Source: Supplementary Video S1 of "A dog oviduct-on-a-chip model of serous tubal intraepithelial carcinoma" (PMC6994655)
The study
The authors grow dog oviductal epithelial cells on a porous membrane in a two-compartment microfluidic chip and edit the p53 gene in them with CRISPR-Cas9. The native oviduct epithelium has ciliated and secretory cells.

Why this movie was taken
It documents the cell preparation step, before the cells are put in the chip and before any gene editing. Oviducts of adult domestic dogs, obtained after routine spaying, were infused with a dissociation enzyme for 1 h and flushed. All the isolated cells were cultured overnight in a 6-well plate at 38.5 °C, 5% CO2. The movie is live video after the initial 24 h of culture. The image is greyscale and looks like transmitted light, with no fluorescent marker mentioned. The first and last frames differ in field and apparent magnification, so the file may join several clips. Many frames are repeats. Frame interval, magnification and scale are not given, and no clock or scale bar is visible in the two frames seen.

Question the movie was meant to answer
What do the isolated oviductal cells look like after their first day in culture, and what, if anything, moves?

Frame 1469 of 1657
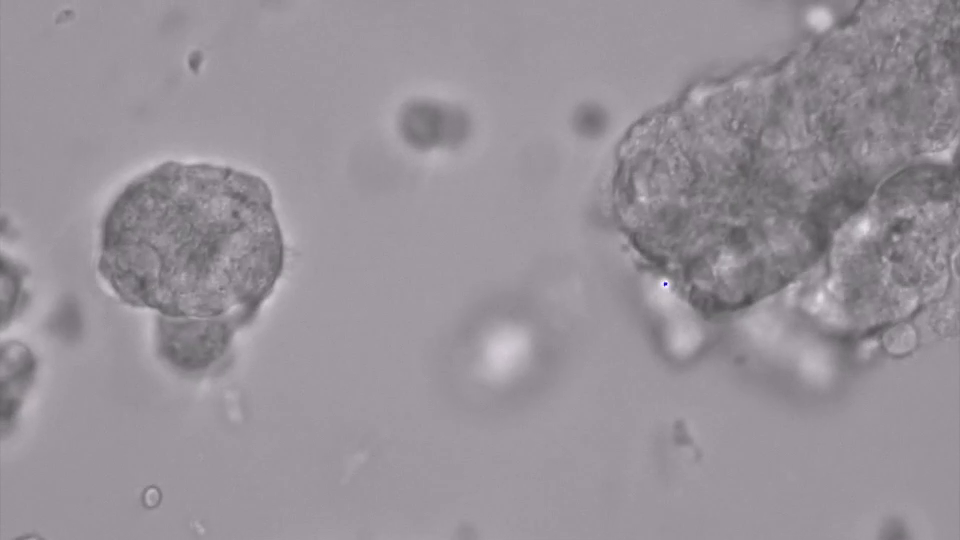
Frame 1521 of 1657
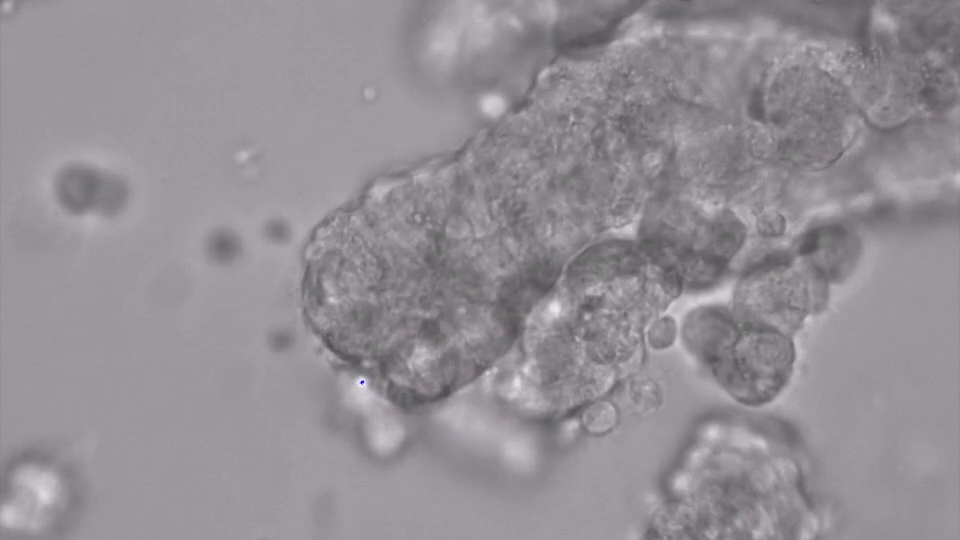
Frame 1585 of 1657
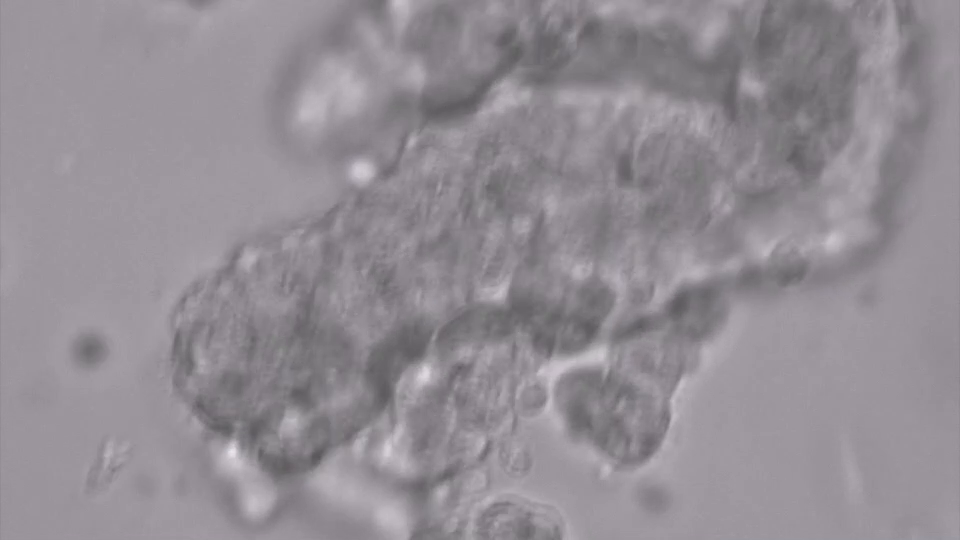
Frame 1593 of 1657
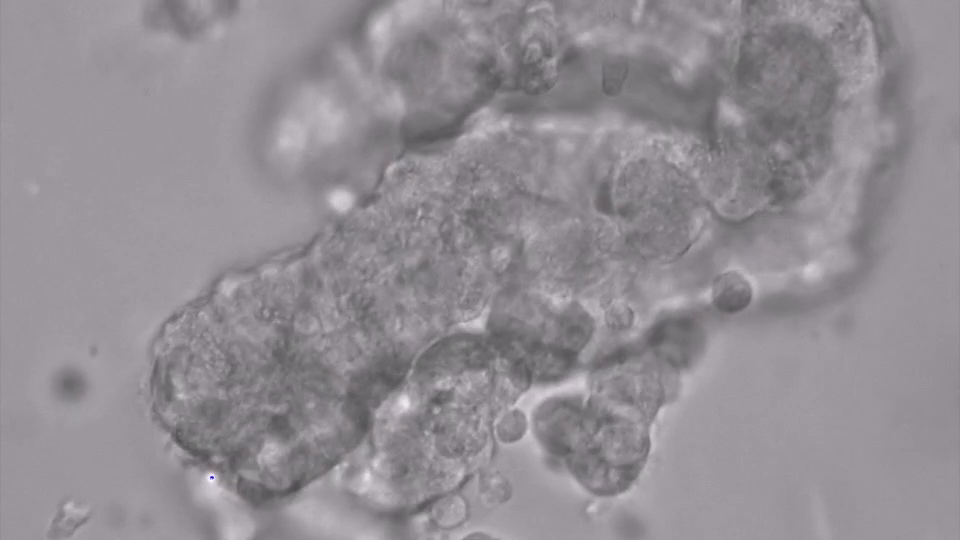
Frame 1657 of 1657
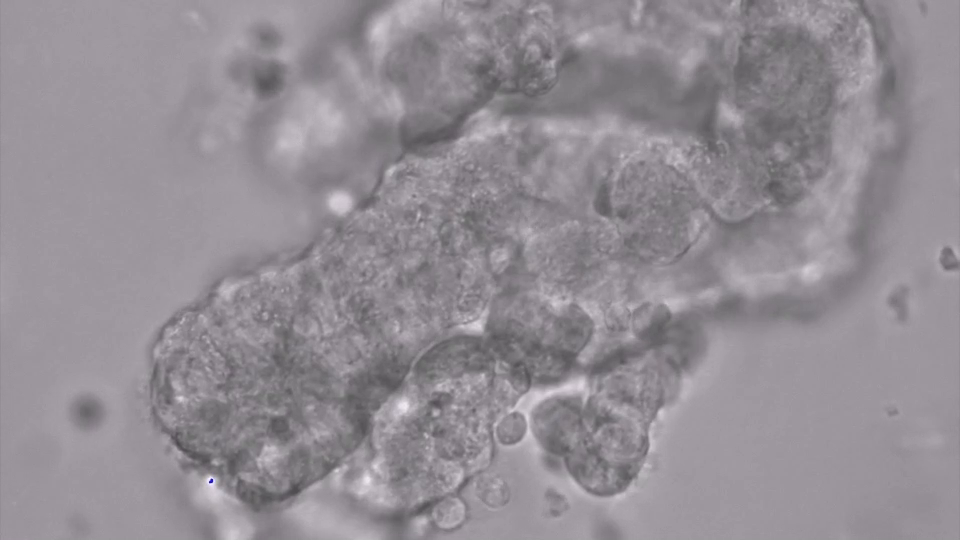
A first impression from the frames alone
A single loose cell is carried along the epithelial border and slows as it enters a crevice. The cell moves along the border while the fragment stays fixed. It covers more ground per frame in the first 16 frames than in the next 48. This resembles, in miniature, the surface transport the oviduct performs, and it ends where the tissue folds. Inference: cilia move the cell and the crevice shelters or traps it. For a study of early tubal lesions, a loose cell being delivered into a fold is worth following, although nothing here shows that it attaches.

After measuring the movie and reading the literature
Drifting cell stops beside another cell
In dish-grown dog oviduct tissue, one loose round cell drifts along the tissue edge and stops advancing beside another cell in a notch just as the clip ends; beating cilia are the likely but untested cause of the drift, and the cell's earlier slowing follows a stage move and is shared by nearby drifting specks.

The decisive tests, arrested cilia and inert beads, do not exist for this movie, so the cause of the motion stays inferred. Oviduct mucosa pieces can round up in culture with their ciliated face outward, and the source paper says so of this preparation. A loose cell drifting past such a fragment is therefore expected.

What is seen: one cell, about 36 px across, travels about 73 px along the border between frames 1594 and 1648, while two of two resident cells do not move. Another round body crosses the same fragment.

The claimed slowing is weak. The cell was already moving about 4.6 px per frame at 1576-1591, by hand-read positions, while the field was being shifted. It then falls from 1.8 to about 1.2, or stays near 1.6 after 1609 by a second method. Two of three off-tissue objects slow too, one does not fall steadily. The fold is not needed to explain this.

The end is more local. From 1648 to 1657, four kept frames, the cell's left rim stays at the same horizontal position, though it still moves 5 px down. Three off-tissue objects move 13 to 21 px in that time; a fourth moves 2 px. The cell lies against a resident cell and is overlapped by a dark lobe. This is arrival at a notch in one cell. It may be contact, or a turn downward or in depth; attachment is not shown.

Cilia remain the likeliest driver, by inference. Particles move in different directions at once, which excludes one uniform drift. In a clip without stage moves, a cell on a turning sphere is carried about 112 px while two of four other objects stay within 4 px; the other two drift 33 and 47 px, so the fluid was not wholly still. Speed does not simply fall with distance from the tissue: a body near the tip outran one 50 px farther out, but two particles elsewhere were as fast or faster. Beating was not resolved.

Nearest print is bead transport over bovine ampulla, PMC4832340. Outward-ciliated oviduct spheroids are in PMC11494963, spinning airway spheroids in PMC5364668, swirl trapping in a model in PMC12779159. All four main figures were opened and none shows this step. What is left is one uncontrolled arrival of an unedited cell, of a familiar kind, with no bearing yet on tubal cancer.

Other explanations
Residual fluid motion after the stage move as main driver, about 0.2. For: fastest during the move, same leftward direction; 2 of 3 off-tissue objects slow with the cell; particles slow after the earlier stop too. Against: directions diverge, and motion goes on about 60 frames after the stop. Seen as a contributor; share not separable.
Thermal or convective drift, about 0.1. For: stage heating unknown; 2 of 4 objects drift in the clip without stage moves. Against: strong differences between neighbours.
Cell moves by its own cilia, about 0.05. For: outline changes. Against: speed like debris; no cilia seen on it.
Crevice slows the cell, as first claimed: about 0.1 for 1594-1640, since most loss of speed comes before the notch and is shared off the tissue.
Stop only apparent, because the cell turns downward or changes depth: about 0.4. For: 5 px downward motion continues and the dark lobe overlaps it.

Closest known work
Nearest: PMC4832340 (opened, passages): 2.8 micrometre beads tracked over opened bovine ampulla at 127 micrometres/s in controls. Same: passive transport over oviduct epithelium. Differs: intact mucosa, calibrated, beads. Left as new here: one loose cell reaching a notch on an everted dog fragment.
PMC6994655 (source, opened, passages): same video and outward-beating cilia; no loose cell mentioned in passages read.
PMC11494963 (opened, passages): bovine oviduct fragments forming floating spheroids with outward cilia; movement attributed to cilia. Same preparation type; no loose-cell tracking in passages read.
PMC5364668 (opened, passages): airway spheroids, healthy ones spinning by cilia. Other tissue.
PMC12779159 (opened, passages): airway simulation with swirls that temporarily trap particles. Theory.
PMC13286972 (opened, passages): apical-out bovine oviduct organoids, polarity imaging.
PMC11639810 (abstract only): cilia shift fluid, particles or cells along epithelia.

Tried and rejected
Camera or tissue drift after 1597: rejected, 2 of 2 resident cells fixed. Uniform bulk drift: rejected by divergent velocities. Crevice as cause of slowing at 1594-1640: not supported. Simple near-fast, far-slow profile: dropped as evidence, since two farther particles were as fast or faster. Still fluid in the 1366-1438 clip: narrowed, 2 of 4 objects still. Automatic edge trace: lost the cell after about 1633. Hough centres at 1651-1657 and rotation by polar correlation: too weak. Flicker map for beating: does not show cilia. Tracker control: static ring 0.11 px/frame.

